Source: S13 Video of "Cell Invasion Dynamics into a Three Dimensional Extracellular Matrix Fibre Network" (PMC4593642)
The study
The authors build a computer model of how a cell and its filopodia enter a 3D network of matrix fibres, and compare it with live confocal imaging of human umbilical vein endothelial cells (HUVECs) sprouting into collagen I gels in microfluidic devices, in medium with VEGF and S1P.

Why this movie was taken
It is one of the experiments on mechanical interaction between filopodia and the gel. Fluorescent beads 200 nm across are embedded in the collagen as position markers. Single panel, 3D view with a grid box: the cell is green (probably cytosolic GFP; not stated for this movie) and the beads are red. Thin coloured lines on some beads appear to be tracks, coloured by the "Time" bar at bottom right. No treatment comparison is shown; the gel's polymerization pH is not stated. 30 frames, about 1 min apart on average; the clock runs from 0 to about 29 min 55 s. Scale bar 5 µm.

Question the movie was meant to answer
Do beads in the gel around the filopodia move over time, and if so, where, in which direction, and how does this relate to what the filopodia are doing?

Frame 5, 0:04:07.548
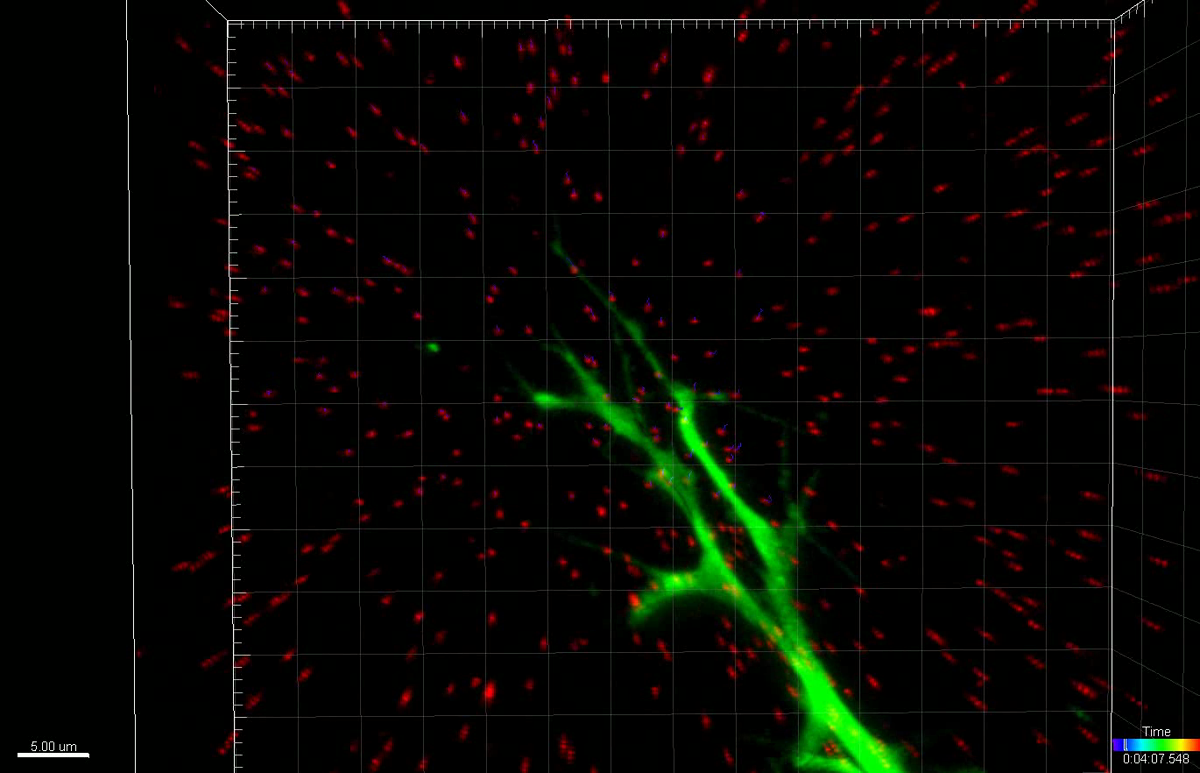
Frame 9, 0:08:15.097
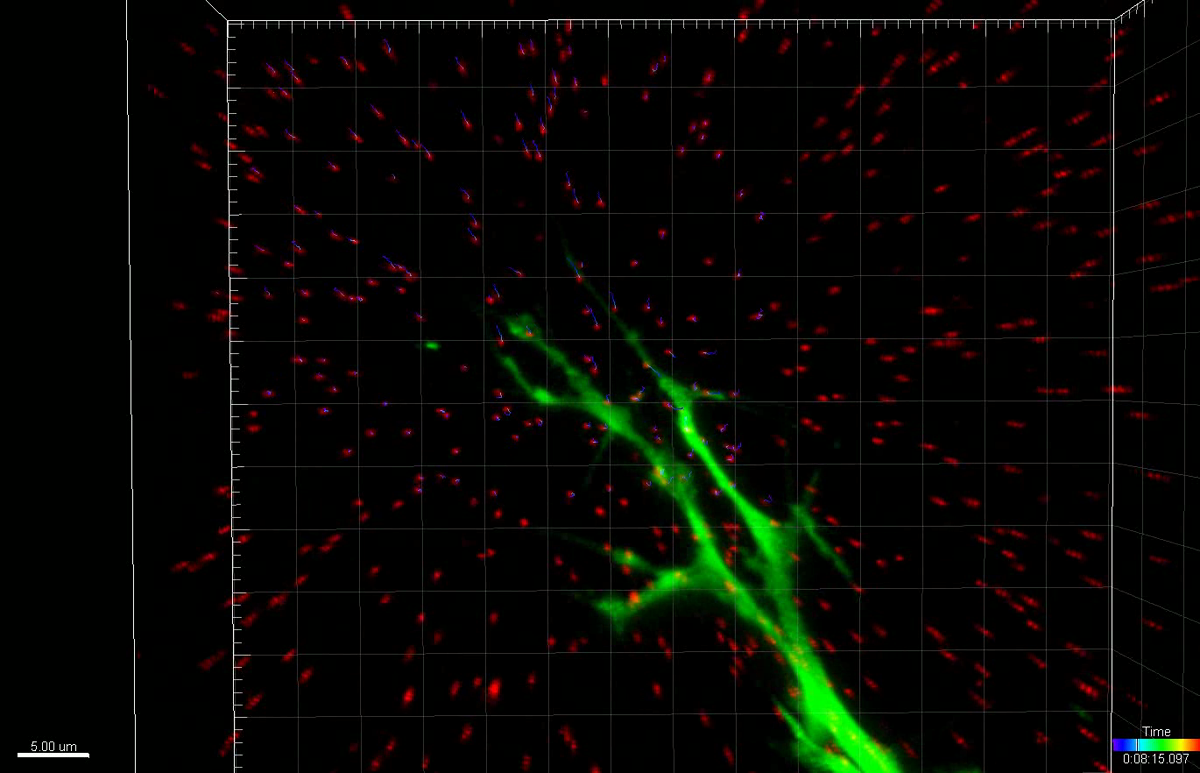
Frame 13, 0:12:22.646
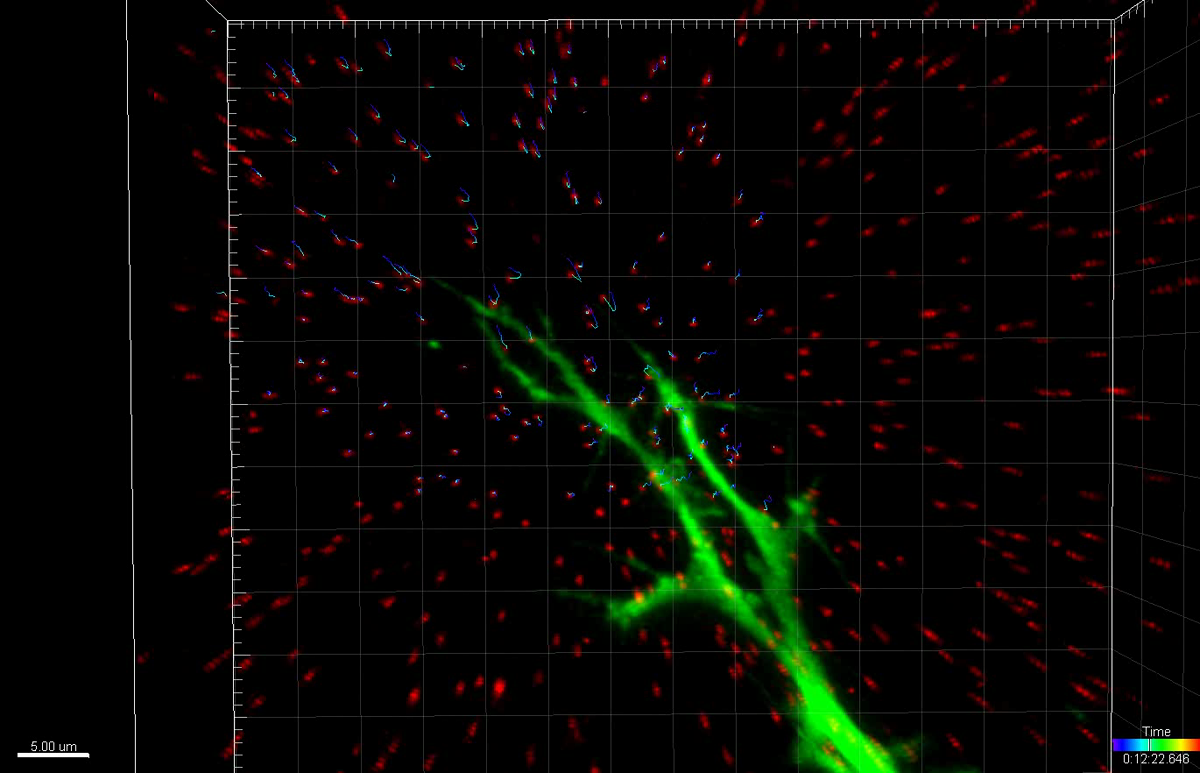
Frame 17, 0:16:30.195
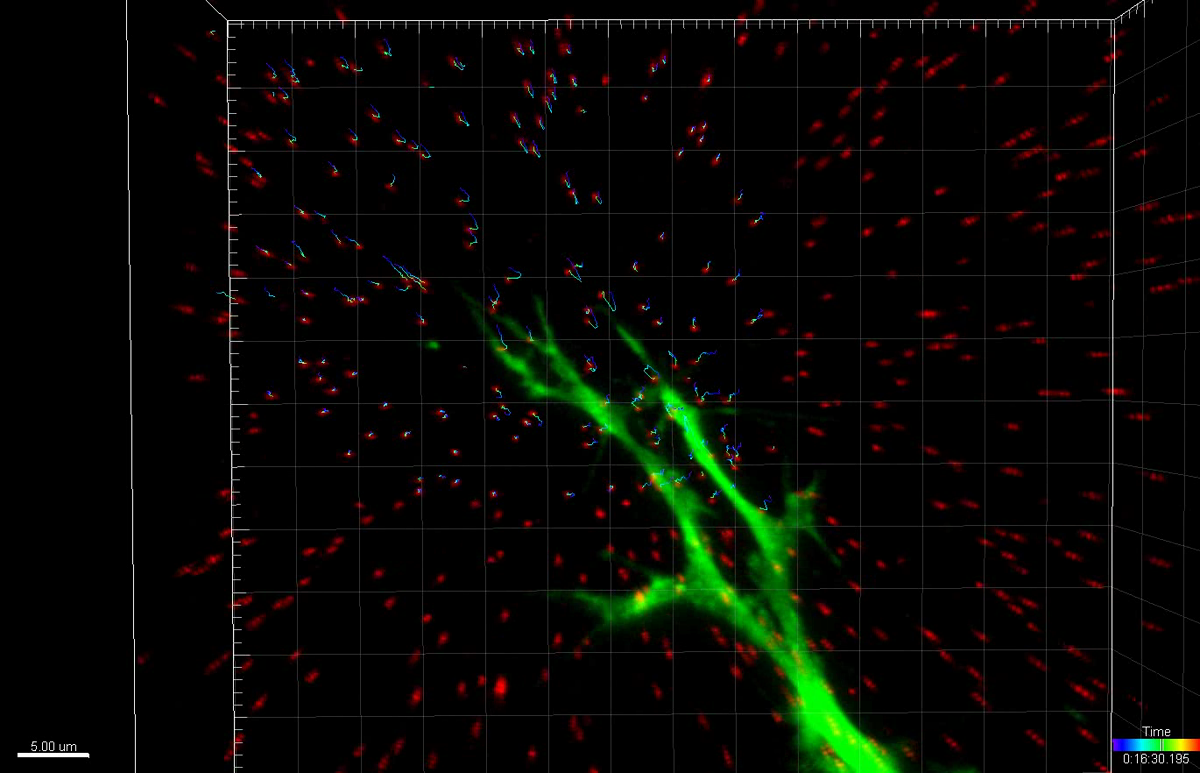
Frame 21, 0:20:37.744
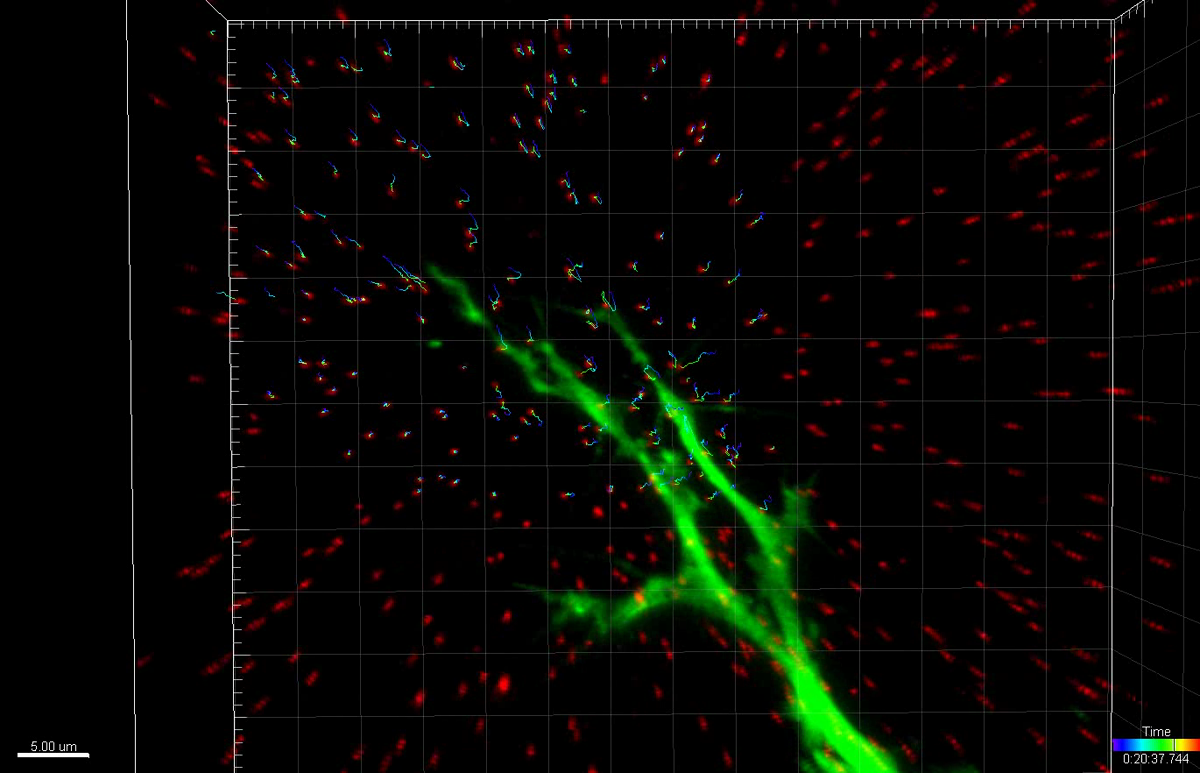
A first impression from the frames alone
The far filopodium retracts without releasing the gel; recoil comes only when the remaining length collapses. Frames: the filopodium shortens by about 4 µm over several minutes while beads ahead hold or creep inward. Between frames 12 and 13 the remaining bright length collapses and many beads spring partway outward, with trails turning hook-shaped. Inference: load sat on adhesions along the shaft or near the arm, so the visible tip was not the force-bearing site. Alternatively, a thread too thin to see kept bearing load until it failed. Either reading challenges a tip-only pulling picture.

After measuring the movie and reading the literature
Filopodium shortens, gel stays loaded, then recoils
In one filopodium, the visible tip drew back about 4 µm over roughly three minutes while the collagen it had pulled stayed in place, and the gel sprang back only when the rest of the filopodium collapsed within a single one-minute frame interval.

What cannot be tested here comes first. There is no adhesion, actin, membrane or fibre label, no cut, and frames are 62 s apart. So the site of grip, and whether collapse or recoil came first, stay open. The finding is one event in one filopodium.

The event itself is seen. The straight arm's filopodium drew gel inward by about 1 µm in frames 1-8. The visible tip then withdrew from 12.6 to 8.2 µm in frames 9-12 at the lowest threshold. Higher thresholds show no shortening, since they stop at dim parts of the shaft; but distal contrast falls to near background and a swelling moves cellward, which supports real withdrawal. Meanwhile beads ahead held, with median steps within 0.03 µm. Between frames 12 and 13 the filopodium fell to 4.7 µm and beads ahead moved outward by a median 0.36 µm: 79% of 14 exceeded 0.2 µm, against 3% of 151 controls. Only interval 14>15 shows a smaller echo, +0.15 µm.

Position matters. Beyond 12 µm, 15 of 17 beads recoiled outward. On the arm, 6 of 7 jumped cellward. Beside the 4-10 µm stretch only 2 of 8 recoiled. Two-sided recoil suggests a taut link letting go. The quiet beads beside the shaft speak against the first reader's idea that load sat on adhesions along the shaft or near the arm. The recoil pattern instead resembles the loading pattern, and a simple fit places both beyond the shortened tip (recoil about 14-20 µm, loading 12-20 µm). That favours a link to distal gel: a fibre held by the retreating tip, or a thread too dim to see. No green signal was found beyond about 11 µm after frame 10, which weighs against the thread. Tip-based pulling is not refuted; only a fixed far tip as the visible anchor is doubtful.

Repeats are mixed. In S14 an arm shortens for 13 frames before beads move, but relaxation is gradual and a neighbouring arm moves too. In S12 relaxation follows retraction without delay. So delay appears in 1 of 2 other measured movies and the snap in none.

The source paper reports outward bead motion on retraction, tip slip and load-and-fail. I did not find the delay or two-sided recoil in its text passages, Figs 5 and 6 or S1 Text. Retraction under load is already published for endothelial protrusions (PMC6946139), and sudden detachment and tethers for filopodia (PMC6689027). What is left as new is the timing: hold, then snap, in a single filopodium in collagen. A new case of a known kind.

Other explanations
(a) Retreating tip keeps gripping a fibre that carries load further out. For: the source paper describes tip crawling and slip; one bead beside the frame-12 tip recoiled 0.41 µm. Against: other beads near that tip hardly moved; no fibre image. About 33%.
(b) Dim thread or membrane tether to the original distal attachment. For: recoil pattern matches the loading pattern; a point-force fit puts recoil at 19 µm (about 14-20) and loading at 14-15 µm (12-20), so the centre did not follow the tip back to 8 µm. Against: no signal beyond 11 µm from frame 11; the fit assumes uniform elasticity and known depth and the intervals overlap. About 27%.
(c) Adhesions spread along the shaft or near the arm. For: shaft adhesions exist in 2D. Against: 2 of 8 nearby beads recoil; on-arm beads move cellward. About 12%.
(d) Left arm held the gel in frames 9-12. For: left-side beads kept creeping in. Against: timing and direction follow the straight filopodium. About 12%.
(e) Plastic creep or slow matrix response hid an earlier release. For: recovery is incomplete. Against: abrupt single-interval recoil. About 10%.
(f) Fading alone rather than shortening before frame 12. For: higher thresholds show no shortening. Against: moving swelling and distal contrast loss. About 4%.
(g) Stage jump or display. Against: controls at 12>13 have residuals of 0.02 and -0.02 µm. About 2%.

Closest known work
PMC4593642 (source, opened): outward bead motion on retraction, tip slip, load-and-fail. Left over: the delay and the two-sided recoil.
PMC6946139 (nearest other paper, opened): endothelial protrusions in bead-laden collagen at 4 s; a main retraction of about 20 µm pulled beads inward, so retracting under load is already published; CytoD retraction relaxes gradually. Left over: a hold then abrupt recoil at one filopodium, not seen in the passages read.
PMC6689027 (opened): trapped beads show filopodia holding load, detaching, or forming actin-free tethers; 2D, external pulling.
PMC4167701 (opened): shaft adhesions with vinculin; 2D.
PMC11711618 (opened, passages only): displacement fields along sprouts.
PMC5668372 (abstract only): platelet filopodia pull fibrin hand-over-hand.

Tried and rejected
Stage jump at frame 13 (pixel difference rises): rejected with control beads. First S14 tracking gave near-zero medians, probably because fixed track lines were detected; redone after removing thin lines. S14 right-filopodium tip values are unreliable (thresholding broke), and its beads also moved (12-33%), so S14 release cannot be assigned to the left arm alone. Tip lengths of 8.8 µm after frame 17 include regrowth and overlay overlap; not used. My earlier view that the grip sat in or near the vanished 4-8 µm stretch was dropped because only 2 of 8 beads beside it recoiled. Tests that cannot be run on these files: faster imaging, laser cuts, adhesion or membrane marker, bead depth.

